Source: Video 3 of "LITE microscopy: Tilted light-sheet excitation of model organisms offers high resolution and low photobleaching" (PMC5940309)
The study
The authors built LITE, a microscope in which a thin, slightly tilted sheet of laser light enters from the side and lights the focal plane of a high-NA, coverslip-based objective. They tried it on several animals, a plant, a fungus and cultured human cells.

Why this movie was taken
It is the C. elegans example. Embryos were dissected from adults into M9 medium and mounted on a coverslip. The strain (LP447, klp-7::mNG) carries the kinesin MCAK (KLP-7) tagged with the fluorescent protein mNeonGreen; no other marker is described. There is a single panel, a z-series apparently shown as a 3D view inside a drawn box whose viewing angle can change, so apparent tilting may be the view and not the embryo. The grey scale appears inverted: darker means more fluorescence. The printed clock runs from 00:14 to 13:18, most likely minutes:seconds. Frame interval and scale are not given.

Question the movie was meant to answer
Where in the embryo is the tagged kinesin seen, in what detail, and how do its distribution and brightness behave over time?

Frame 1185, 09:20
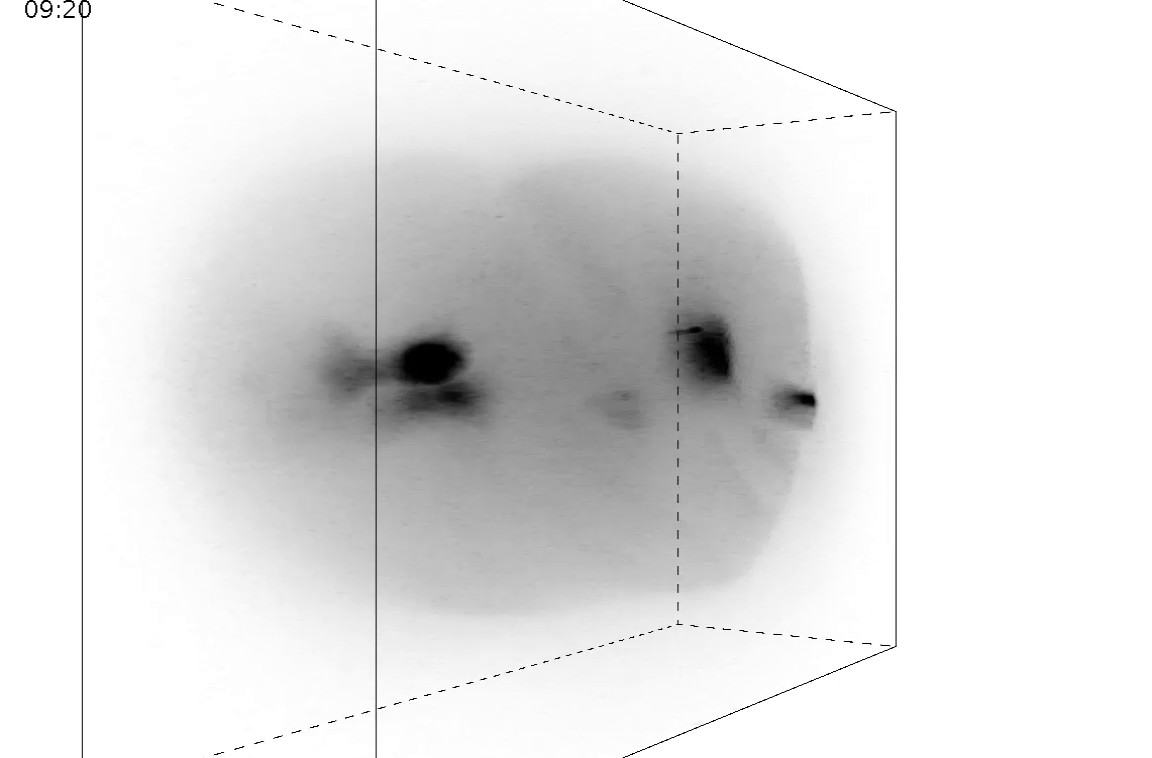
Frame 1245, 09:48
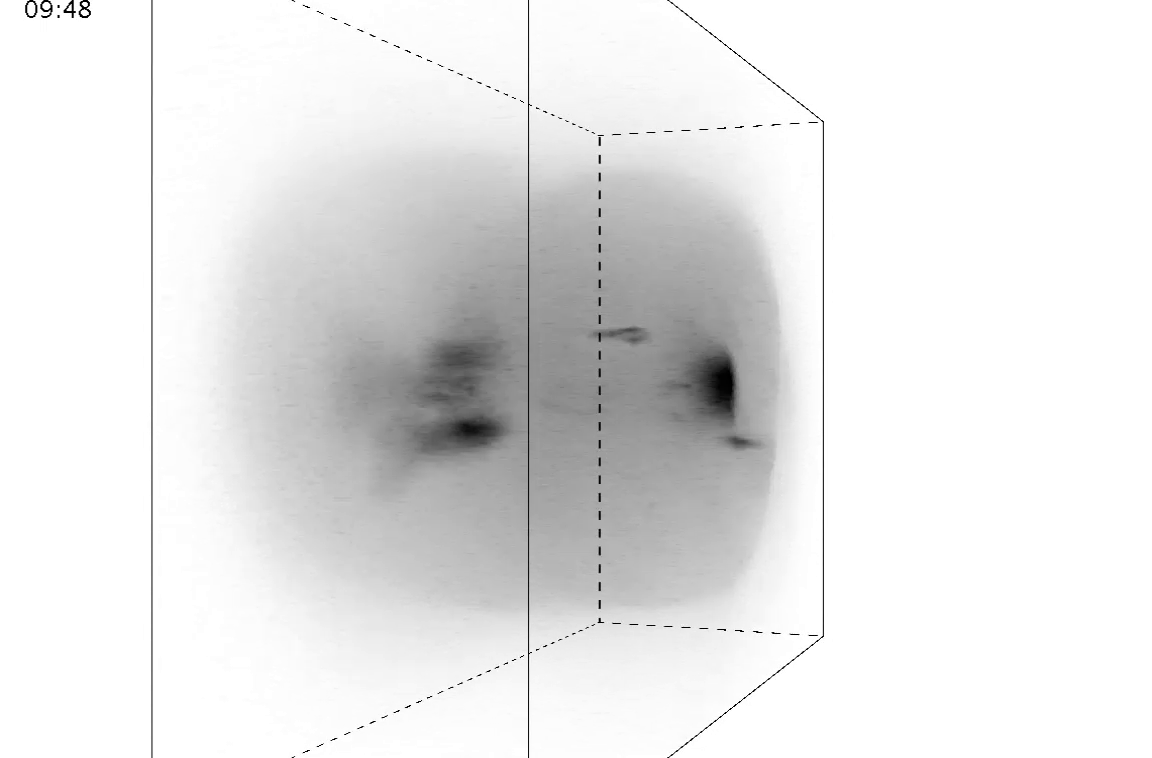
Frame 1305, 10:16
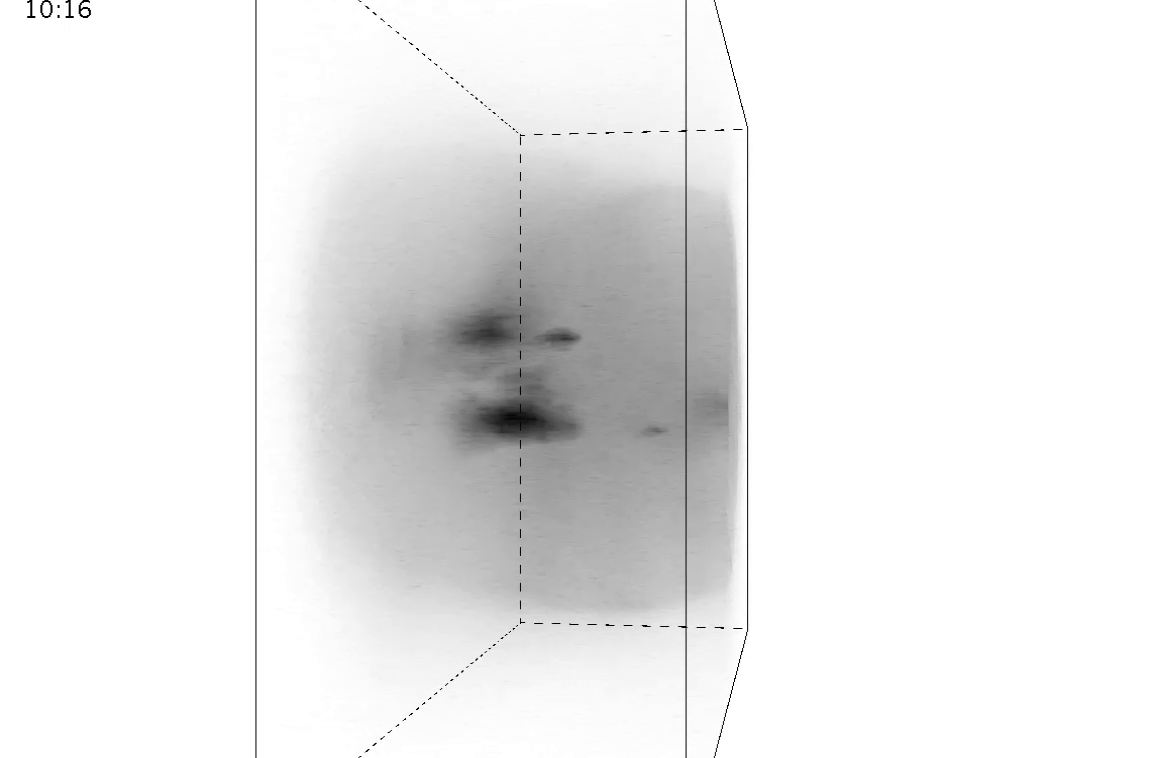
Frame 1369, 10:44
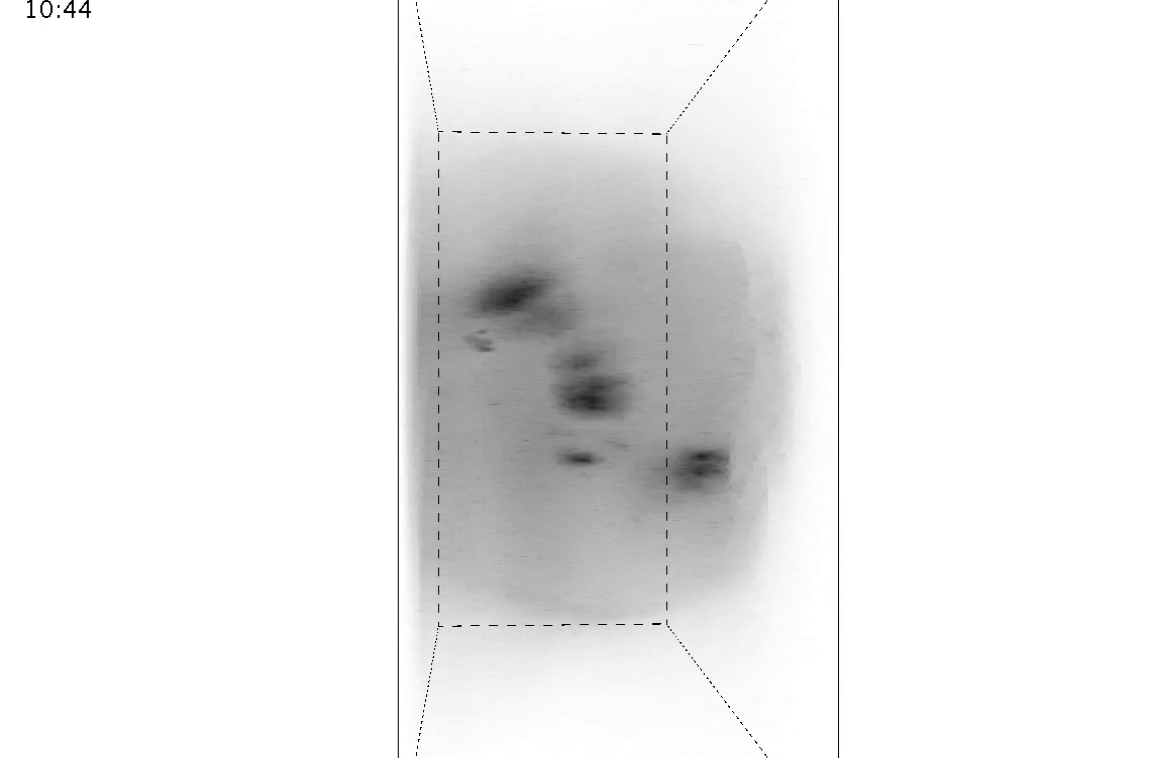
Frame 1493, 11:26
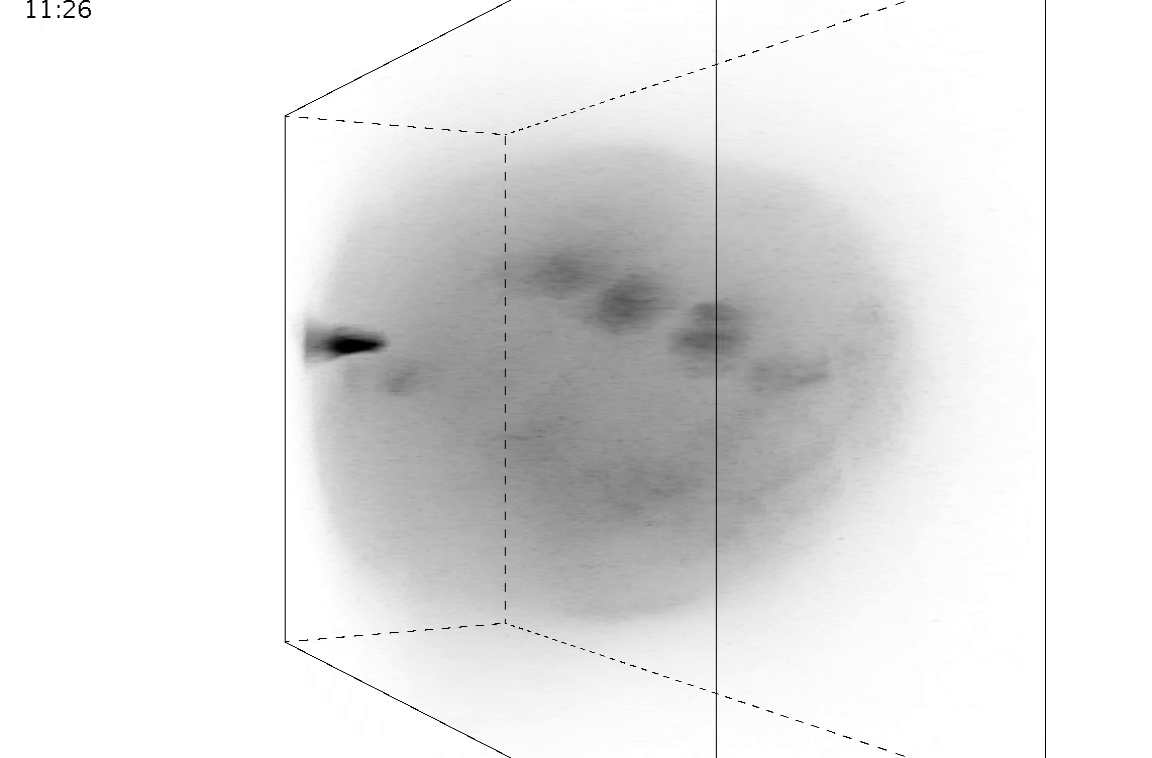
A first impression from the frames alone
Large, rapidly damped rocking of P1's posterior pole in anaphase. Seen: from 09:34 to 10:16 the posterior pole changes side at every new volume, by about a tenth to an eighth of embryo length, then settles by 11:26. The outer polar body stays put, so the embryo is not swinging. Known: zygote spindles rock in anaphase under cortical pulling. Inference: P1 inherits a strong, short-lived pulling imbalance. Fourteen-second sampling is too coarse for the period, and the true amplitude may be larger.

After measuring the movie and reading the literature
Germline precursor spindle rocks as it divides
In one two-cell worm embryo, the rear end of the spindle in the germline precursor cell jumped to the other side in every successive 14-second image stack for nearly two minutes around chromosome separation, then became quiet; what pulls it, and how regular the swing is, were not tested.

What cannot be settled comes first. This is one P1 division in one tagged embryo, sampled every 14 s. Nothing perturbs or measures force. Eight values alternate strictly by chance in 6.8% of random orderings, so the motion is secure but its rhythm is not.

The worm zygote's spindle rocks in anaphase as cortical motors tug its asters. The first reader saw something similar in P1, in a turning 3D view seen nearly end-on, where two similar spots might be confused.

The view can be undone. Each volume is shown over a range of angles and the drawn box fixes the camera; predicted edges match to a few pixels. Parallax separates the poles: the posterior one, nearer the viewer, crossed the screen faster in 4 of 4 volumes in which both were followed during the large swings.

Along the axis the turn does not affect, the posterior pole drifts smoothly through metaphase. From 09:34 to 11:12 it sits at -2.3, +2.6, -4.0, +2.0, -1.3, +1.0, -1.0 and +0.9 box-scaled microns, reversing at 6 of 6 opportunities, then quietens. The largest step is about 14% of embryo length. The outer polar body, measured identically, deviates by no more than 0.3 in 14 volumes. The anterior pole moves the opposite way in 3 of 3 intervals early on, but later both poles once moved together, on a doubtful track. The observation stands, slightly longer lasting than first reported.

Two measurements went against a neater story. Depth and long-axis estimates wander by up to 4.6 units even for the polar body, so they are not used. And AB is no clean still control: its lower pole alternates by about 2 units in depth. I therefore do not claim that rocking is peculiar to P1.

The mechanism is only partly supported. Zygote rocking needs strong pulling and GPR-1/2, and P1's earlier rotation uses LIN-5 and GPR, so cortical pulling is the natural inference. An imbalance "inherited" by P1 is untested. A period near 28 s fits, as does about 9 s. Each z-sweep takes nearly the whole interval, so amplitude and damping may be distorted.

The paper reports localisation and resolved chromosomes only. Its still is P1 metaphase, before the rocking; Fig. 4 and the supplement add nothing on poles. The nearest paper opened, PMC2686839, quantifies this motion in the zygote. What is left as new is a 3D trace in one P1 cell, and older unread papers may mention the behaviour. A real motion, a new case of a familiar kind, worth fast single-plane imaging.

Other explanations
1. Poles swapped between volumes: 0.03. Tested by parallax, rejected in 4 of 4 volumes.
2. View rotation, perspective or embryo swinging: 0.02. Tested: box fit and polar body Y deviation 0.3 or less in 14 of 14 volumes.
3. Slow z-sweep: planes take about 12.9 of 14 s. It distorts depth and shape and shifts sampling time; it cannot alone move a still pole sideways 5-6 units. Sole cause 0.03; modifier of amplitude and phase, very likely.
4. Irregular swings rather than oscillation: 0.2. Strict alternation has 6.8% chance probability; the falling envelope argues for oscillation but was noticed after the fact.
5. Pushing by furrow or AB rearrangement: 0.1. AB and polar-body Y is smooth while P1 reverses; but the anterior P1 pole also drifts one way to about -5.5, probably from such a cause.
6. Tag or illumination effect: low, untested.

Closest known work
Nearest, opened: PMC2686839. Wild-type zygote posterior centrosome rocks by 18.4% of egg width under pulling forces, less after ppk-1(RNAi) or GPR-1/2 reduction. Same motion and pole; different cell (zygote, not P1). Left as new: a 3D trace of similar motion in P1 in one embryo (largest step roughly 23% of egg width, a different measure from the cited span).
Passages read: PMC5794175, pole oscillations across nematodes, first division only. PMC5053539 and PMC6214656, P1 spindle rotation needs LIN-5/GPR; P1 anaphase oscillation not described in what was read. PMC12621997, chromosome segregation including AB and P1, no rocking hit. PMC13448692, spindle elongation from 2 to 64 cells, no rocking hit. PMC13712525, PMC5829501, PMC6684319 and PMC4557309: no P1 oscillation hit.
Older P1, PAR and LET-99 spindle papers were not reachable; three guessed ids were not in the open collection.

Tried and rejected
Swapped poles, view rotation and embryo motion were tested and rejected. Withdrawn after a check: the claim that the AB spindle stays steady, because its lower pole alternates by about 2 units in depth and depth is too noisy to decide. Withdrawn: depth and AP excursions as evidence, since the static polar body shows up to 3.7 and 4.6. A unique period or damping time was not estimated because of 14 s sampling.

